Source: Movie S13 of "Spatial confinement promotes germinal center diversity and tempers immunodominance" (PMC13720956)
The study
The authors study germinal centers (GCs), clusters of motile B cells in lymph node follicles. They compare mice with and without a working Gα13–Arhgef1 signalling pathway in B cells, using live imaging, multicolour lineage labels and B cell receptor sequencing.

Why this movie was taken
It is a control (Arhgef1+/–) recording for comparison with Arhgef1–/– movies. An explanted popliteal lymph node from an immunized Arhgef1+/– Aicda-CreERT2 Rosa26-Confetti/Confetti mouse was filmed by multiphoton microscopy. Short-term tamoxifen switches on Confetti colours in GC B cells: RFP red, YFP green, GFP cyan, CFP blue. Second harmonic signal is also blue. Macrophages can be visible because they autofluoresce in several channels. Gray cells are dye-labelled naïve lymphocytes transferred 24 hours before imaging. Cells were not tracked. Single panel; 60 µm stack every 35 s for about 117 min; clock in min:sec; scale bar 50 µm.

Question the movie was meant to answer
How are the Confetti-labelled cells and the transferred naïve lymphocytes arranged relative to each other over time, and how do they compare in appearance?

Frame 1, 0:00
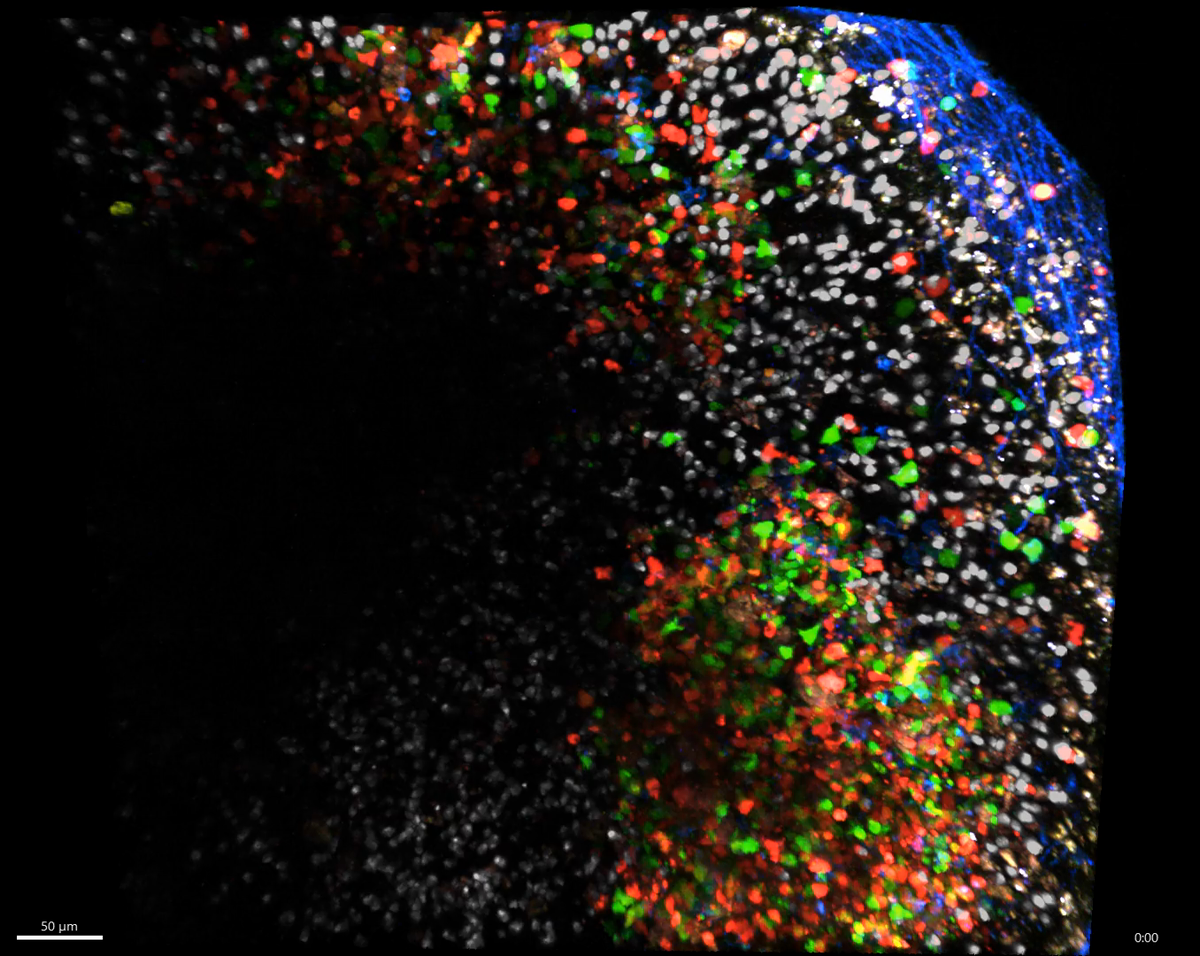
Germinal centers in this immunized lymph node hold dividing, hypermutating B cells together in the follicle, while naïve lymphocytes migrate through the tissue around them. From other work, S1PR2 signals through Gα13 and Arhgef1 to activate RhoA, which restrains GC B cell migration and helps keep the cells clustered where S1P is low. This Arhgef1+/– node retains one working copy, so it shows the control arrangement against which loss of confinement can be judged.

At the start, confinement looks largely intact. Confetti-labelled cells pack into two dense clusters, and transferred naïve cells fill the follicle between them and toward the collagen capsule, seen by second harmonic signal, but are sparse inside. Each cluster mixes several Confetti labels, so neither is visibly dominated by one; a shared label does not prove shared clonal origin. Naïve cells are small, smooth and fairly uniform, whereas many Confetti cells are larger and more angular, as expected of activated, motile B cells. Some Confetti cells already lie outside the clusters, out to the capsule; these could be memory precursors, plasmablasts or stray GC cells. Speckled multichannel cells beneath the capsule are probably autofluorescent macrophages. The dark interior probably reflects signal lost with depth, so absence of cells there cannot be inferred.

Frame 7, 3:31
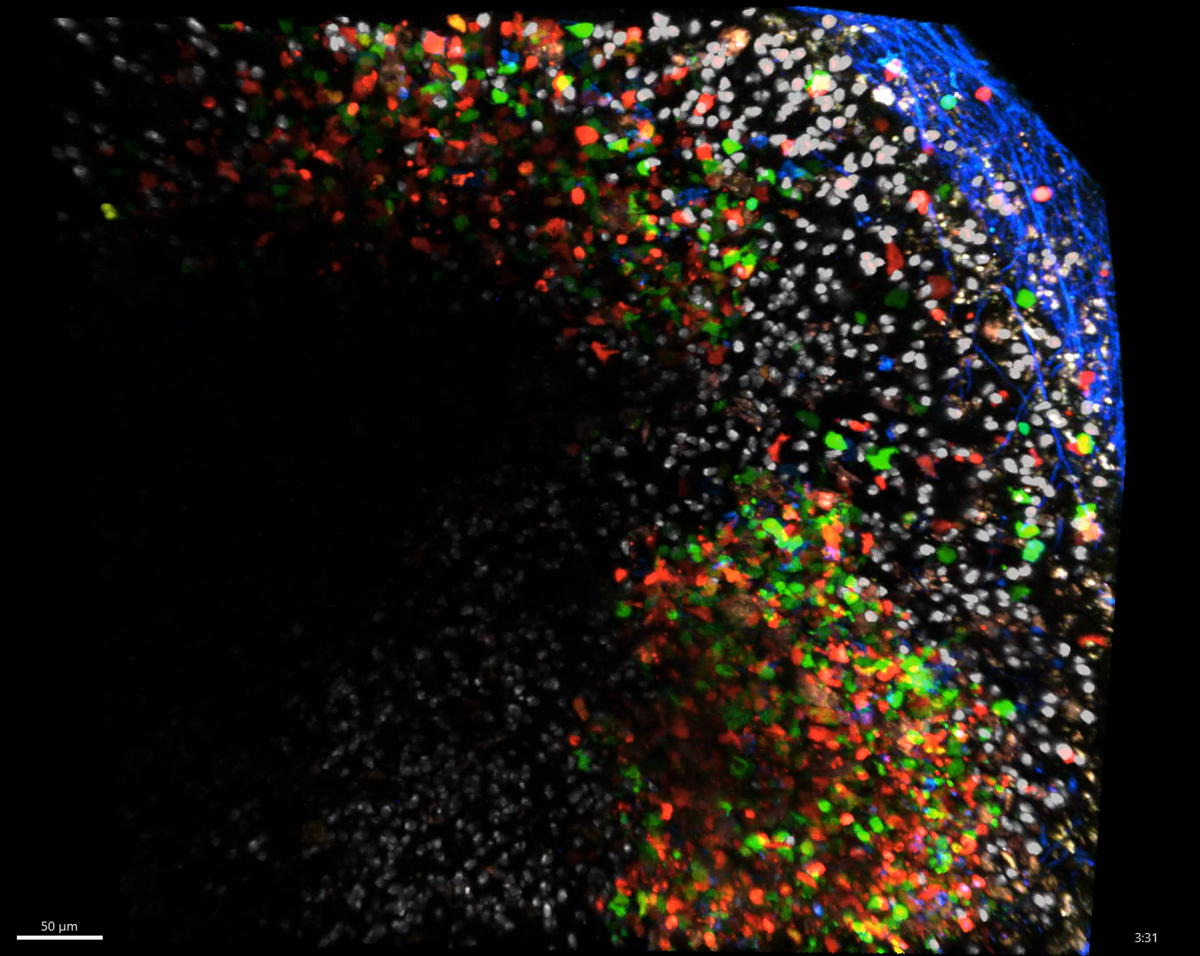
The germinal centers hold their shape while their cells keep moving. Over three and a half minutes the Confetti-labelled cells in both clusters change neighbours and outline, yet the cluster borders stay where they were and naïve cells remain sparse inside. The capsular collagen hardly shifts, so this reshuffling is real cell migration rather than tissue drift. Confinement here therefore appears to be dynamic: cells crawl, but probably turn back or stay before dispersing, as expected with Gα13–Arhgef1 signalling intact.

Naïve lymphocytes rearrange around the clusters but stay compact and oval. Outside the clusters, Confetti cells behave unevenly. YFP cells beside the tip of the lower cluster repeatedly change shape while moving only about a cell diameter, and an RFP cell at that tip stretches out without clearly leaving. A CFP-range cell in the follicle and several rounded cells near the capsule barely move. These could be plasmablasts, resting memory cells or, where autofluorescent, macrophages.

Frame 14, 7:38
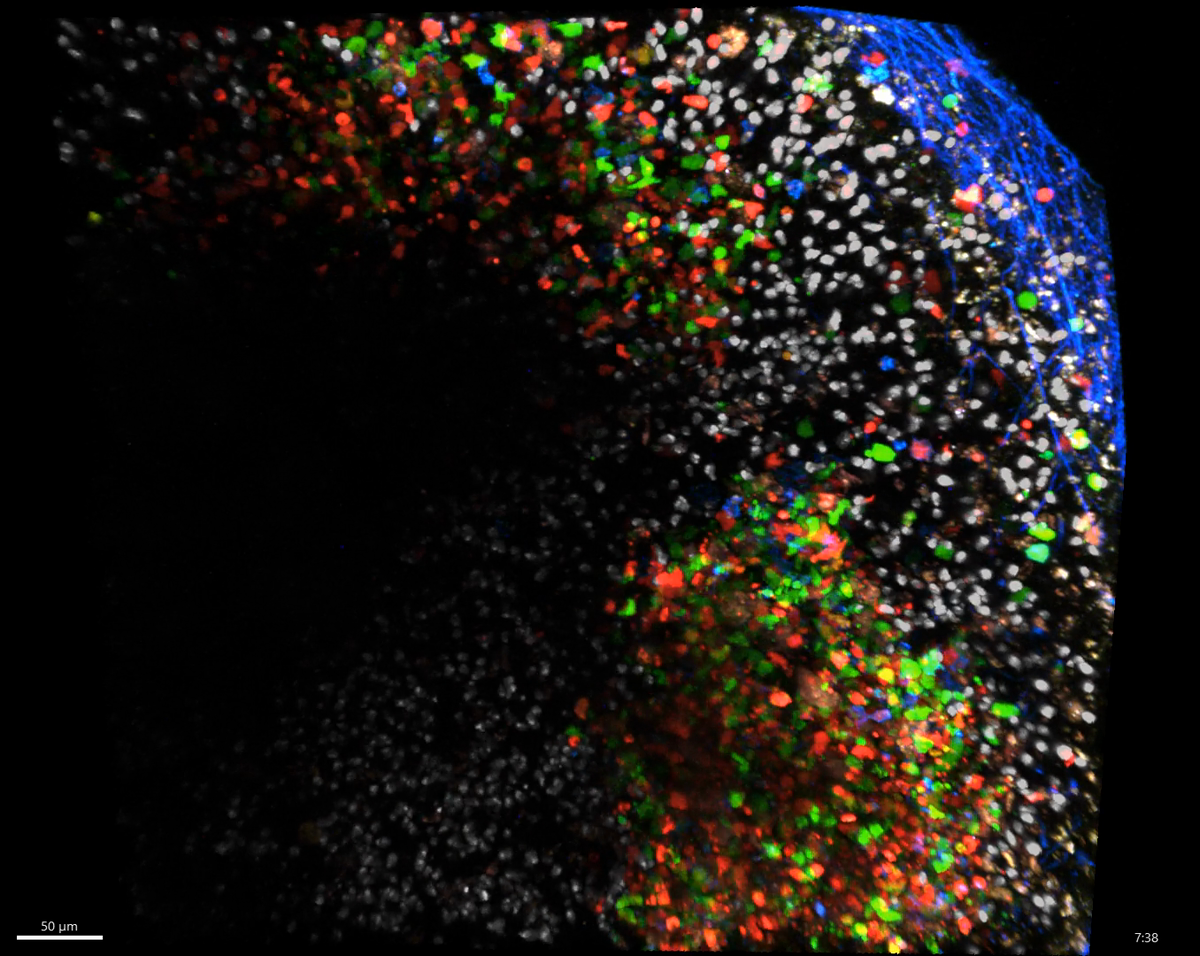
Confinement continues to hold while individual cells at the germinal center edge go different ways. The clearest case is the pair of YFP cells outside the tip of the lower cluster. One edges about 15 µm toward the cluster over three and a half minutes, rounding up and then becoming irregular, and by 7:38 it is no longer distinguishable. It may have joined the cluster, gone deeper or left the stack; its final step was not captured. Its partner stays outside. The RFP cell at the tip, previously stretched out, draws in rather than leaving. Both are compatible with edge cells turning back, but two cells cannot establish it.

Inside both clusters the Confetti cells keep swapping neighbours within stable borders, and naïve cells stay small, oval and mostly outside. Near the capsule, a line of YFP and GFP cells loosens, whereas a CFP-range cell and several rounded labelled cells stay put. Motility therefore varies among the outlying cells, which probably include more than one cell type.

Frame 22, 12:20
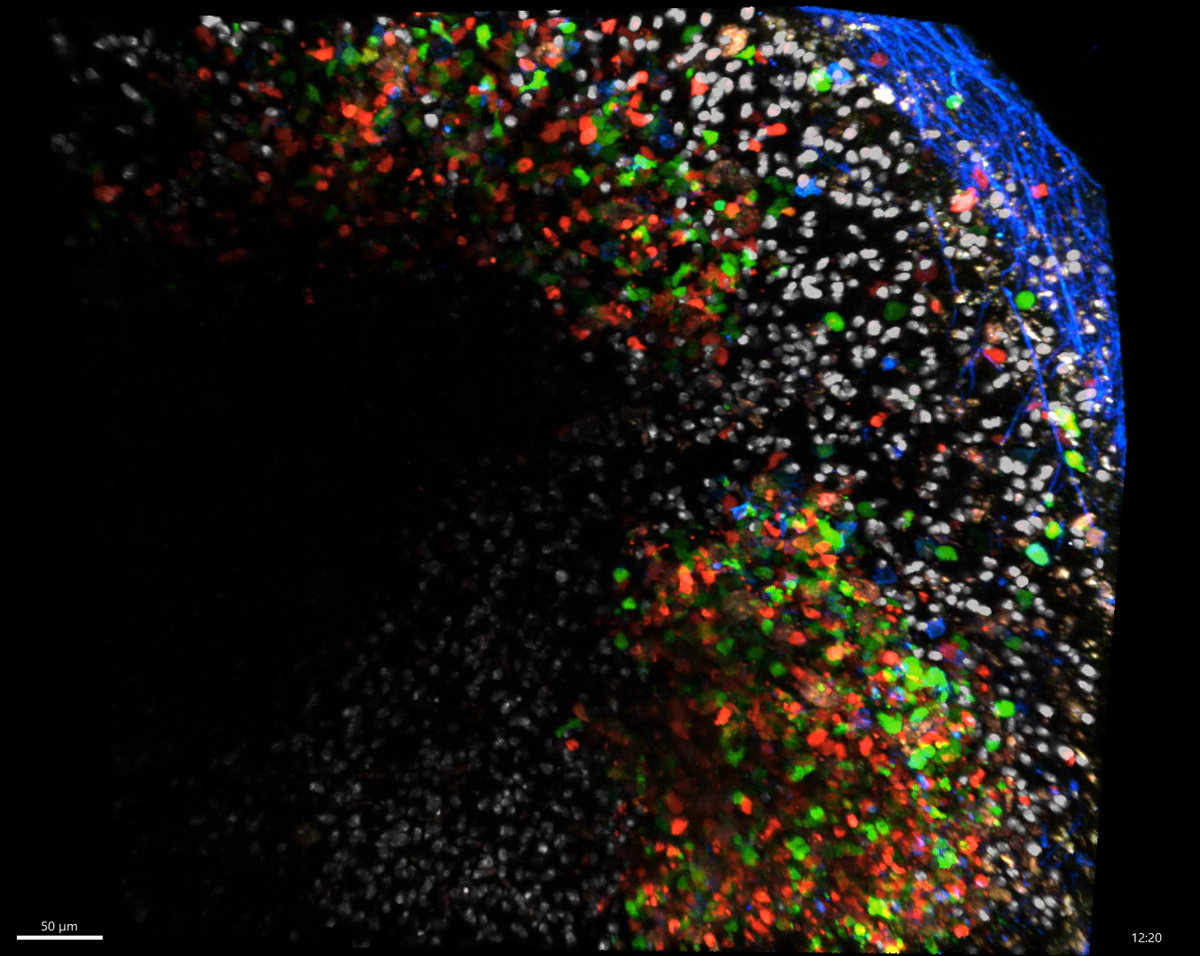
Both germinal centers keep their borders as their cells go on exchanging neighbours, but the cells between them turn over, and depth matters to that reading. The YFP cell left outside the lower cluster's tip rounds up, shrinks in place by 10:35 and is gone by 11:45 without approaching the cluster. An RFP/CFP-range neighbour fades from view over the same minute or so. Meanwhile another YFP cell appears among the naïve cells near the upper cluster by 9:59, with no visible path from it, then shifts only about 10 µm. These cells probably crawl across the edge of the imaged volume; fragmentation of the shrinking cell is less likely but not excluded. That weakens the suggestion that the first YFP cell rejoined the cluster.

The RFP cell at the tip stretches outward again, so its earlier retraction was probably one cycle of probing while staying at the border. A lobed CFP cell beside the upper cluster also changes shape with little displacement, while naïve lymphocytes rearrange around it, still small and oval.

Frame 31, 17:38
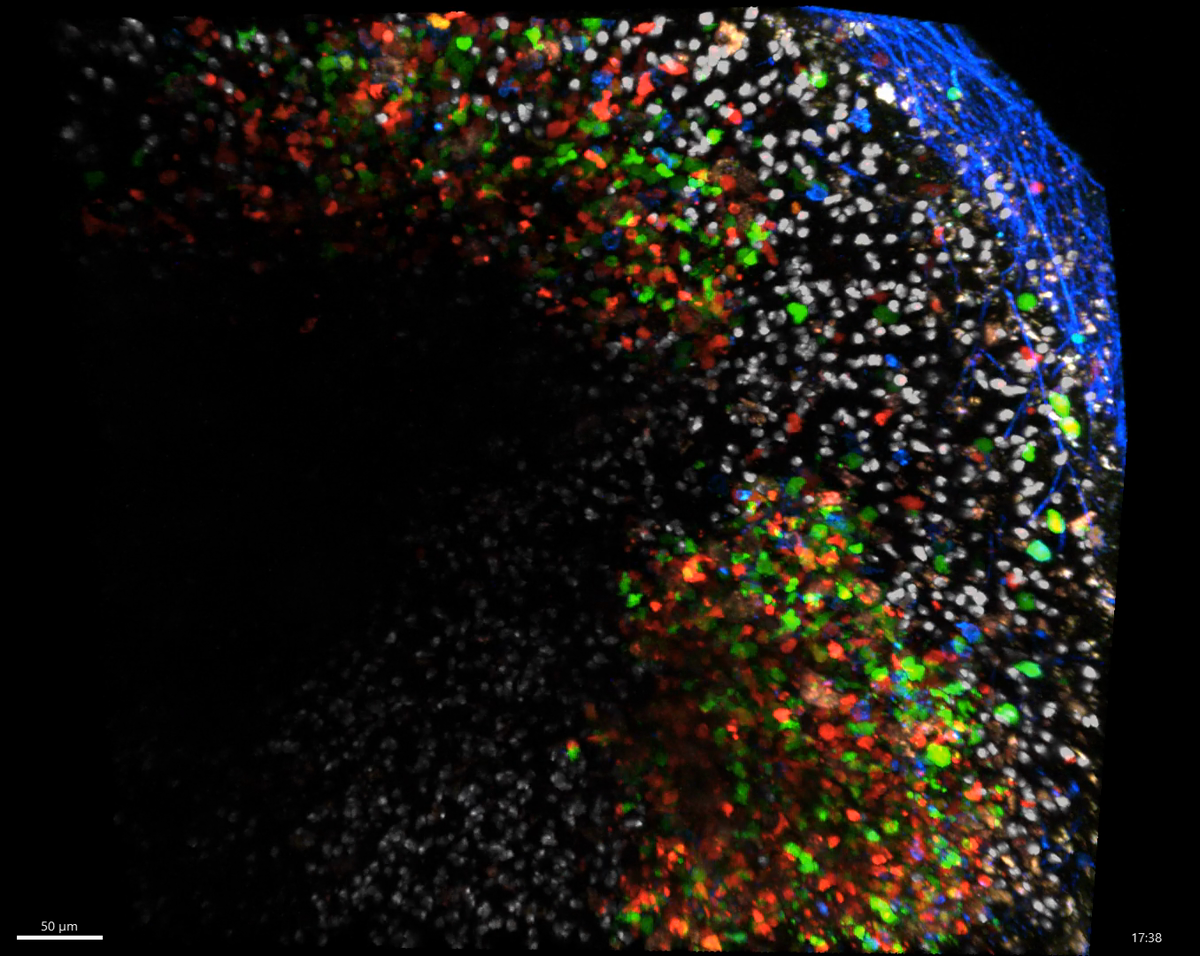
The germinal centers still hold most of their cells, but a labelled cell now leaves the lower one's border. The stretched RFP cell, which has sat just outside the dense tip since the first minutes, moves away from it, reaching about 20–25 µm farther into the naïve-cell zone in five minutes. It was therefore not only probing, although its emergence from inside the cluster was never seen. One departure does not mean confinement is lost: Gα13–Arhgef1 signalling probably makes exit uncommon, and this cell may yet turn back.

Near the upper cluster, the isolated YFP cell travels about 20 µm toward the border but remains outside it. Its dimmer neighbour and another RFP cell in the follicle hardly move, while an RFP cell beneath the capsule shifts roughly 20 µm. Outlying cells therefore differ in both motility and direction. Naïve lymphocytes keep rearranging, partly filling a sparse patch beside the upper cluster, and remain smaller and more uniform than the Confetti cells. Few enter either cluster visibly, so the two populations stay largely separate.

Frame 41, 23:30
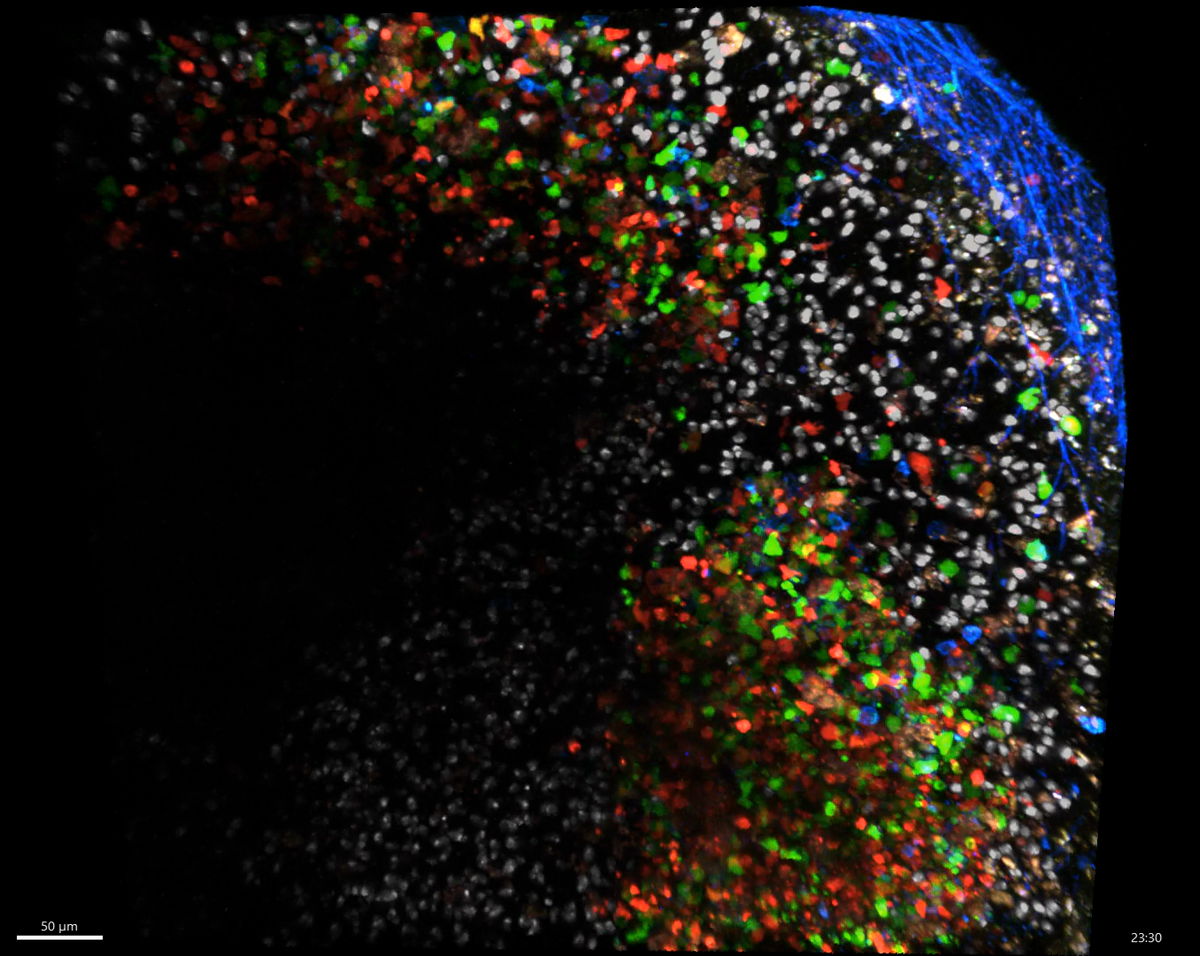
A labelled cell outside the germinal centers divides. Near the capsule, a rounded YFP cell about 11–12 µm across, parked there from the start, elongates at 18:48, pinches in the middle by 19:59 and is two rounded bodies, each about 8–9 µm wide, by 20:34. No second YFP cell approaches, so this is almost certainly cytokinesis. A sessile, dividing B-lineage cell there is probably a plasmablast.

The upper germinal center draws in another cell. The isolated YFP cell sits still until about 19:20, elongates by 20:34, then crawls roughly 25 µm to reach the YFP cells at the cluster edge by 23:30. This pause, polarisation and run look like active migration; a B cell returning toward retention cues is likely, although chance encounter or overlap in depth remains possible.

The RFP cell that moved off the lower cluster's tip stays among the naïve cells without clearly advancing or returning. A larger RFP cell nearby moves about 20 µm, mostly before 20:34, then stalls. Farther along the capsule, one YFP cell shifts inward while its brighter rounded neighbour stays put. Naïve lymphocytes keep reshuffling, still smaller, rounder and mostly outside.

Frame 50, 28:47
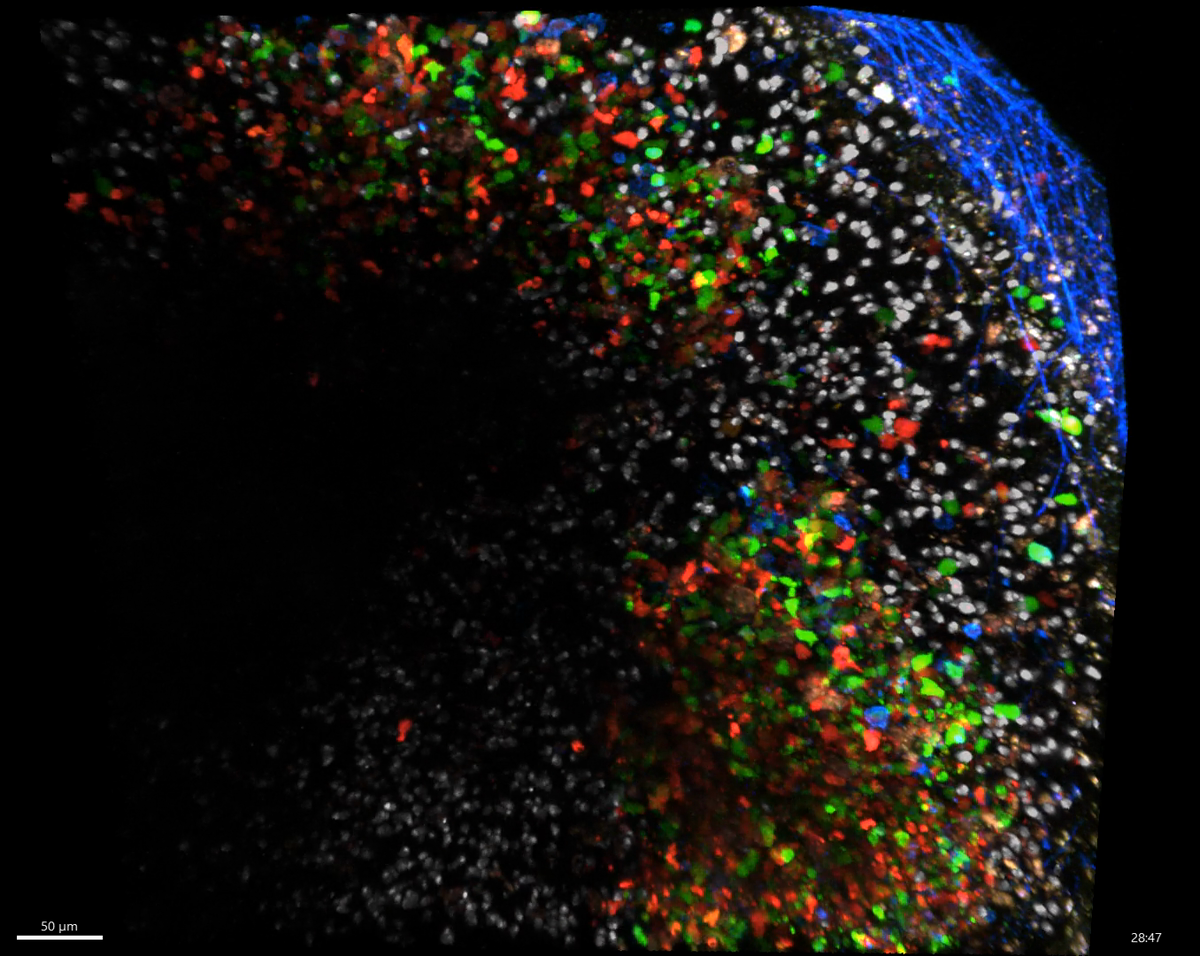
The germinal centers hold their borders while the Confetti cells outside them move in bouts, so the earlier "stalled" cells were probably only pausing. The larger RFP cell beyond the lower cluster's tip resumes crawling, drifting about 20–25 µm away from the cluster to end beside a dim YFP/GFP-range cell and another RFP cell. An RFP cell in the mid-follicle travels about 30 µm roughly parallel to the capsule, with its fastest step of about 10 µm just before 25:50, then slows and stretches sideways. The CFP cell beside the upper cluster elongates and shifts outward about 20 µm. These differing headings do not suggest a general pull back to the clusters.

Near the capsule, a YFP cell crawls up to its rounded, stationary neighbour. By 27:02 an RFP cell appears among deep naïve cells, over 100 µm from the lower cluster, probably entering from another depth rather than just escaping. Naïve lymphocytes keep reshuffling, smaller and rounder, and remain sparse inside both clusters.

